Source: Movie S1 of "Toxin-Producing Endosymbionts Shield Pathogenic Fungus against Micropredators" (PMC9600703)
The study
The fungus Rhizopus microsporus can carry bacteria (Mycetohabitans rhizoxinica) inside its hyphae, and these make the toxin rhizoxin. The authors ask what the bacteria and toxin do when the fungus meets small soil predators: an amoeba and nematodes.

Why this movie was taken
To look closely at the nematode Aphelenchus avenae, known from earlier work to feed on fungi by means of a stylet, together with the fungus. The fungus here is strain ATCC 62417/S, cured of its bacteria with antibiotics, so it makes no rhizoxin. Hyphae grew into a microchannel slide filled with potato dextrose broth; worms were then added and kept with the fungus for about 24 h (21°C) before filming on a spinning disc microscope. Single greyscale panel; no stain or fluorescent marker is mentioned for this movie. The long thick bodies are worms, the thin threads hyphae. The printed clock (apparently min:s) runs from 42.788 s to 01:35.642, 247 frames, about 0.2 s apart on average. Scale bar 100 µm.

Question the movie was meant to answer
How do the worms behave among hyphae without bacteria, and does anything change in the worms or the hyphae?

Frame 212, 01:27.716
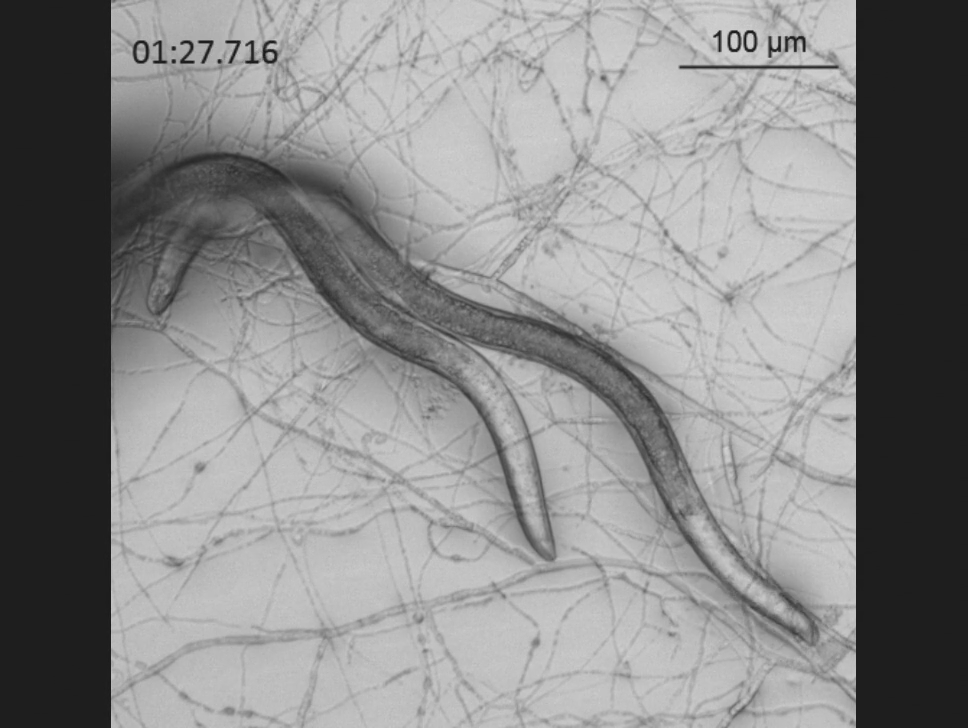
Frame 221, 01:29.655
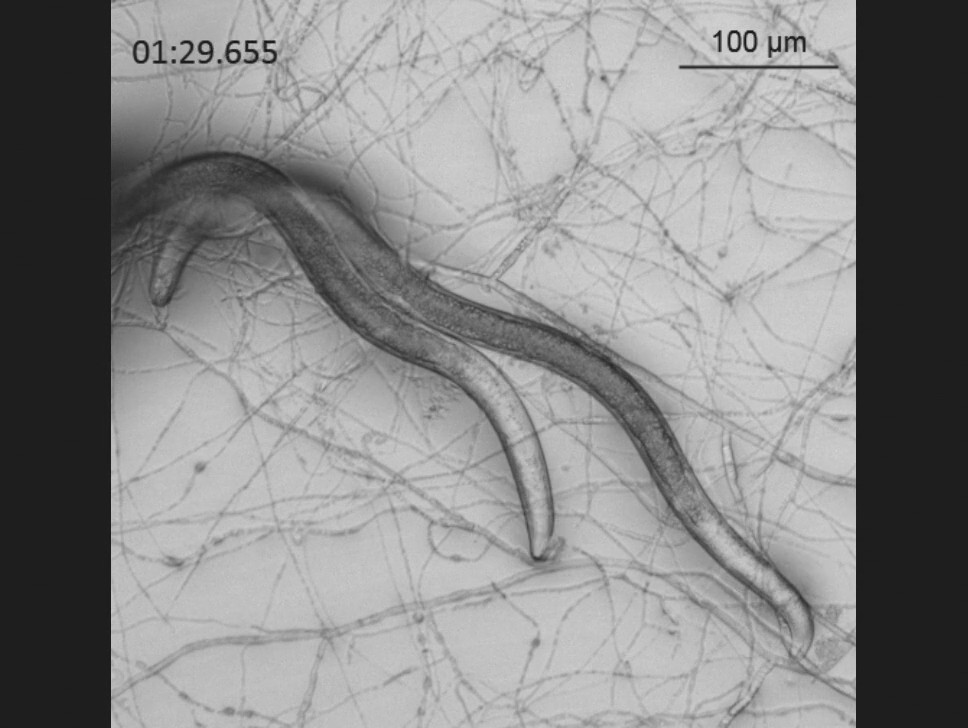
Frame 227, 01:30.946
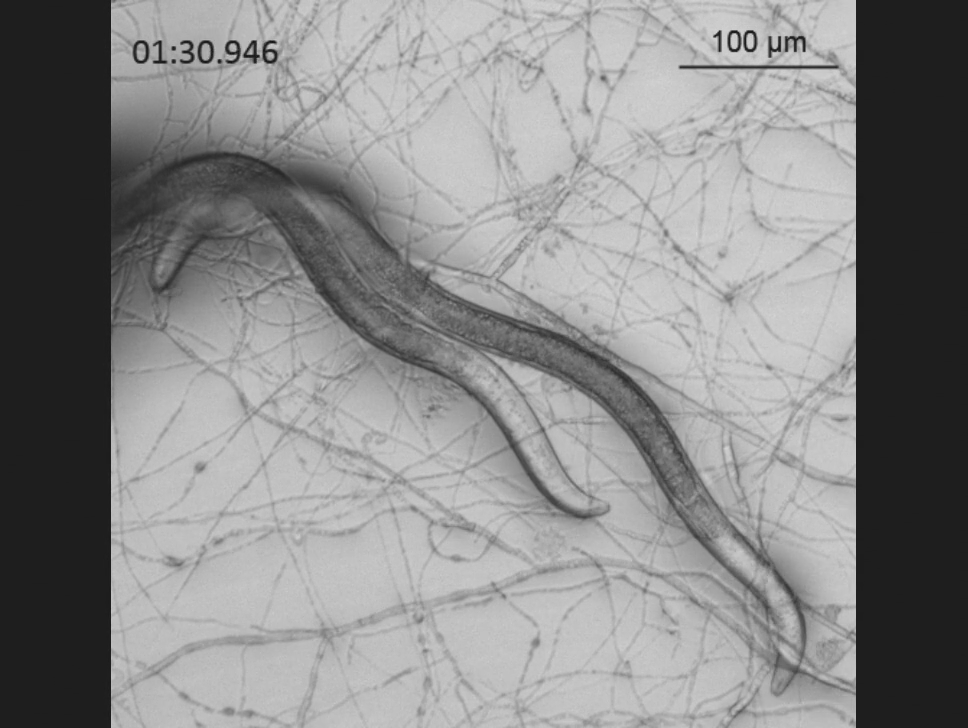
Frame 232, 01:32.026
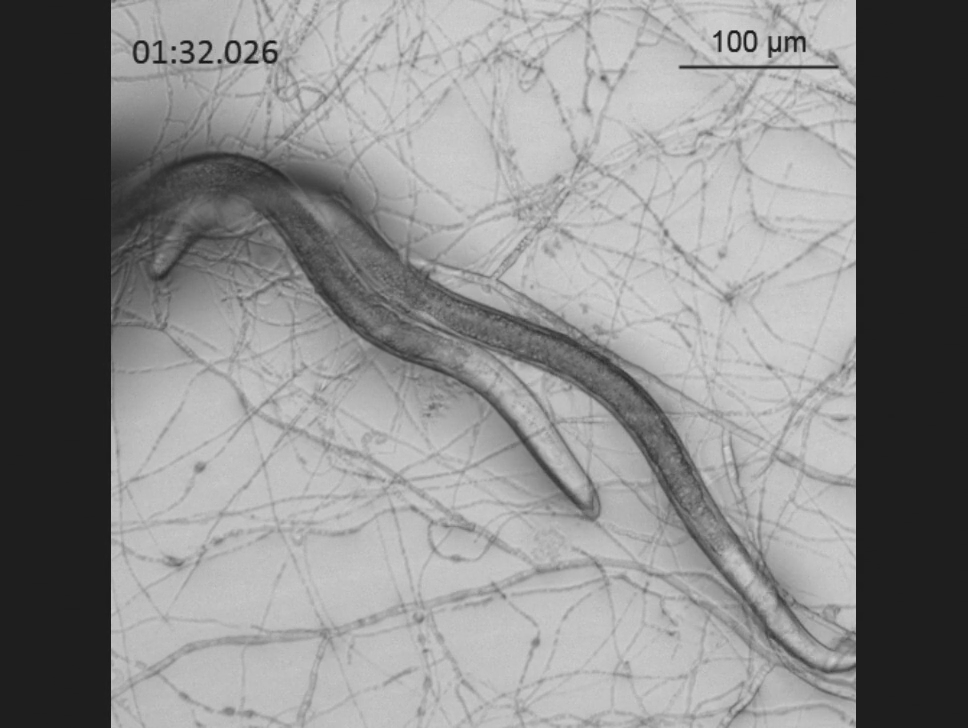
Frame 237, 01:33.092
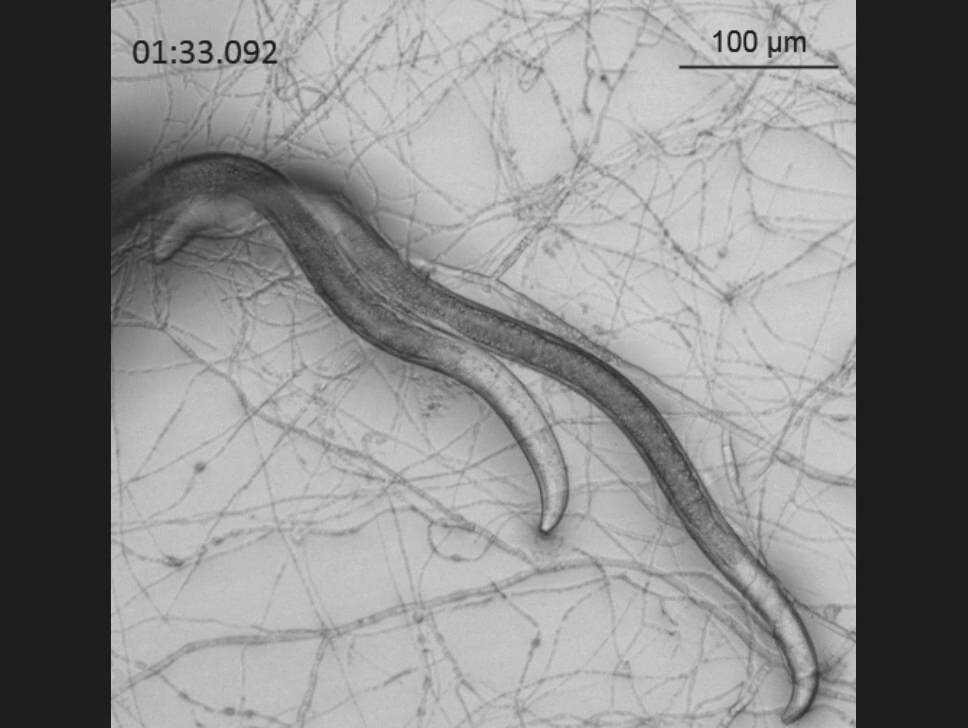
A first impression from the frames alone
The hypha still discharges strongly after intake has almost stopped, so the meal did not end because the hypha was empty. By frame 212 the notes record almost no flow to the lips. When the head lifts (frames 220-221) a granular plume appears that is absent in frame 218, and contents rush to the hole at about 40 µm/s, faster than at any time during feeding (peak about 20 µm/s). Inference: enough turgor remained to drive fast flow, so intake was limited by the worm (stylet lumen, pump, valve or satiety) or by a plug in the stylet. This weakens the summary's idea that falling yield ends a meal. The plume and withdrawal show in the sheets. The speeds come from my earlier notes and cannot be remeasured here.

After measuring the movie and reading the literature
Pierced fungal thread still spurts after worm's meal
In the one complete meal filmed, the contents of a fungal thread spurted out when the feeding worm lifted its head, so the thread was not empty; why the worm stopped feeding is not shown.

What could not be tested comes first: this is 1 of 1 complete meal, with no second movie, no pressure measurement and only five frames per second. Why the worm stopped is therefore open.

What is seen is clear. An Aphelenchus avenae feeds on a thick Rhizopus hypha. As its head lifts (frames 219-220) granular material appears outside the hypha, and by frame 225 forms a ball about 20 um wide. Inside, a dark front runs towards the hole: 12 px in 0.20 s, 38 um/s, and 42 um/s by a second method for the same step. Compression blocks add about 13 um/s of doubt, and the neighbouring steps under the head's shadow gave low-quality, conflicting values. Stage drift and wall movement stayed below one pixel, so this is not a tug. The hypha was not empty.

The course of the meal was less simple than the first reader thought. Kymographs show contents from the right drawn to the lips at about 20 um/s early, 4-12 um/s in mid-meal and 7-14 um/s late, with 12 um/s still present in frames 206-210. Intake fell unevenly but had not faded away shortly before the end.

Flow then seems to stop around frames 211-212, when the stylet is no longer visible in the hypha and shear stacks fall to zero. This part is weak. One tracker still reads 8.5 um/s at frames 214-218, a line search over frames 210-216 still favours movement, and the pairwise correlation fails to see flow that is certainly present at frames 206-210. The number meant to mark the stylet is larger before puncture than after, so I rely on the picture only. Stylet retraction, with the hole held shut for 1.7-1.9 s, remains my best reading at about 55%.

The first reader's further step, that the worm must have limited intake because the jet was faster, does not follow: an open wound resists flow less than a stylet. A plug, or refill from the mycelium while the hole was shut, is not excluded.

Bulb activity was at baseline in frames 186-193 while contents moved, which hints at flow driven by the hypha. Against that, bulb activity and flow both fell from early to mid meal, as a pump would give.

The source paper already reports and shows the leak; Fig. S1 and Table S5 add nothing. What is left as new is a set of flow speeds and timings for one meal. Nine searches found no such measurement.

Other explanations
(1) Flow never fully stopped before withdrawal; the worm simply left (about 20%). For: 8.5 um/s tracker leg at f214-218 and f210-216 line search. Against: shear stacks and stylet picture. The hypha is still not empty under this rival.
(2) Plug in the stylet or closed valve, then withdrawal (about 10%). For: possible stop 1.7-1.9 s before the leak. Against: flow 12 um/s just before; stylet seems to leave at the same moment.
(3) Local exhaustion, then refill from the mycelium while the hole was shut (about 10%). For: yield was about half its early peak. Against: late flow not falling. Not excluded; pressure not measured.
(4) Worm fluid makes the plume (about 3%). Against: hyphal contents move to the hole at the same time and the ball is granular.
(5) Tug, refocus or compression mimics the surge (about 2%). Against: drift and wall shift under 1 px, front confined to the lumen, plume left behind. The speed value does remain exposed to compression.

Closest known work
Nearest opened: PMC9600703, the source (passages; Fig. 6C). Same event and same leak. What is left as new: flow speeds in the hypha through one meal, and the timing of plume and surge.
PMC6238071 (opened in passages): A. avenae pierces hyphae with a stylet and takes in cytoplasmic toxins; no flow or leak in the passages read.
PMC6434838 (opened in passages): A. avenae with Coprinopsis in a microfluidic device, transcriptomics; no single-meal flow in the passages read.
PMC5656841, PMC5745230 (not opened; abstracts): wounded ascomycete hyphae bleed cytoplasm until septal pores are plugged; same kind of wound bleeding, no nematode.
PMC2694278 (not opened, seen): streaming and plugs in Neurospora.
Recalled, untested leads: older light-microscope accounts of Aphelenchus feeding; sap exuding from cut aphid stylets. Nine searches found no measured hyphal flow through a nematode meal; the index covers only open papers.

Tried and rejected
Frame-pair correlation as evidence that flow stopped: rejected, it reads near zero during known 12 um/s flow. Stylet-shadow number: rejected as a stylet measure, because it is larger before puncture. Plume area: rejected, mask filled its box. Shear stacks: aliases at 14-24 px/frame and false zeros at f196 and f202, so only supportive. Hyphal width: no change above 0.5-1 px steps, so no pressure estimate. Bulb activity: 0.12 before the meal, 1.31 and 1.15 early, 0.65-0.75 later, 0.26 at f186-193; it falls together with flow from early to mid meal, which also fits a pump-driven meal and so counts against a purely pressure-driven one, and strokes can be missed at 5 frames/s with stale compression blocks. Earlier wording that intake stopped 'at once' is withdrawn.

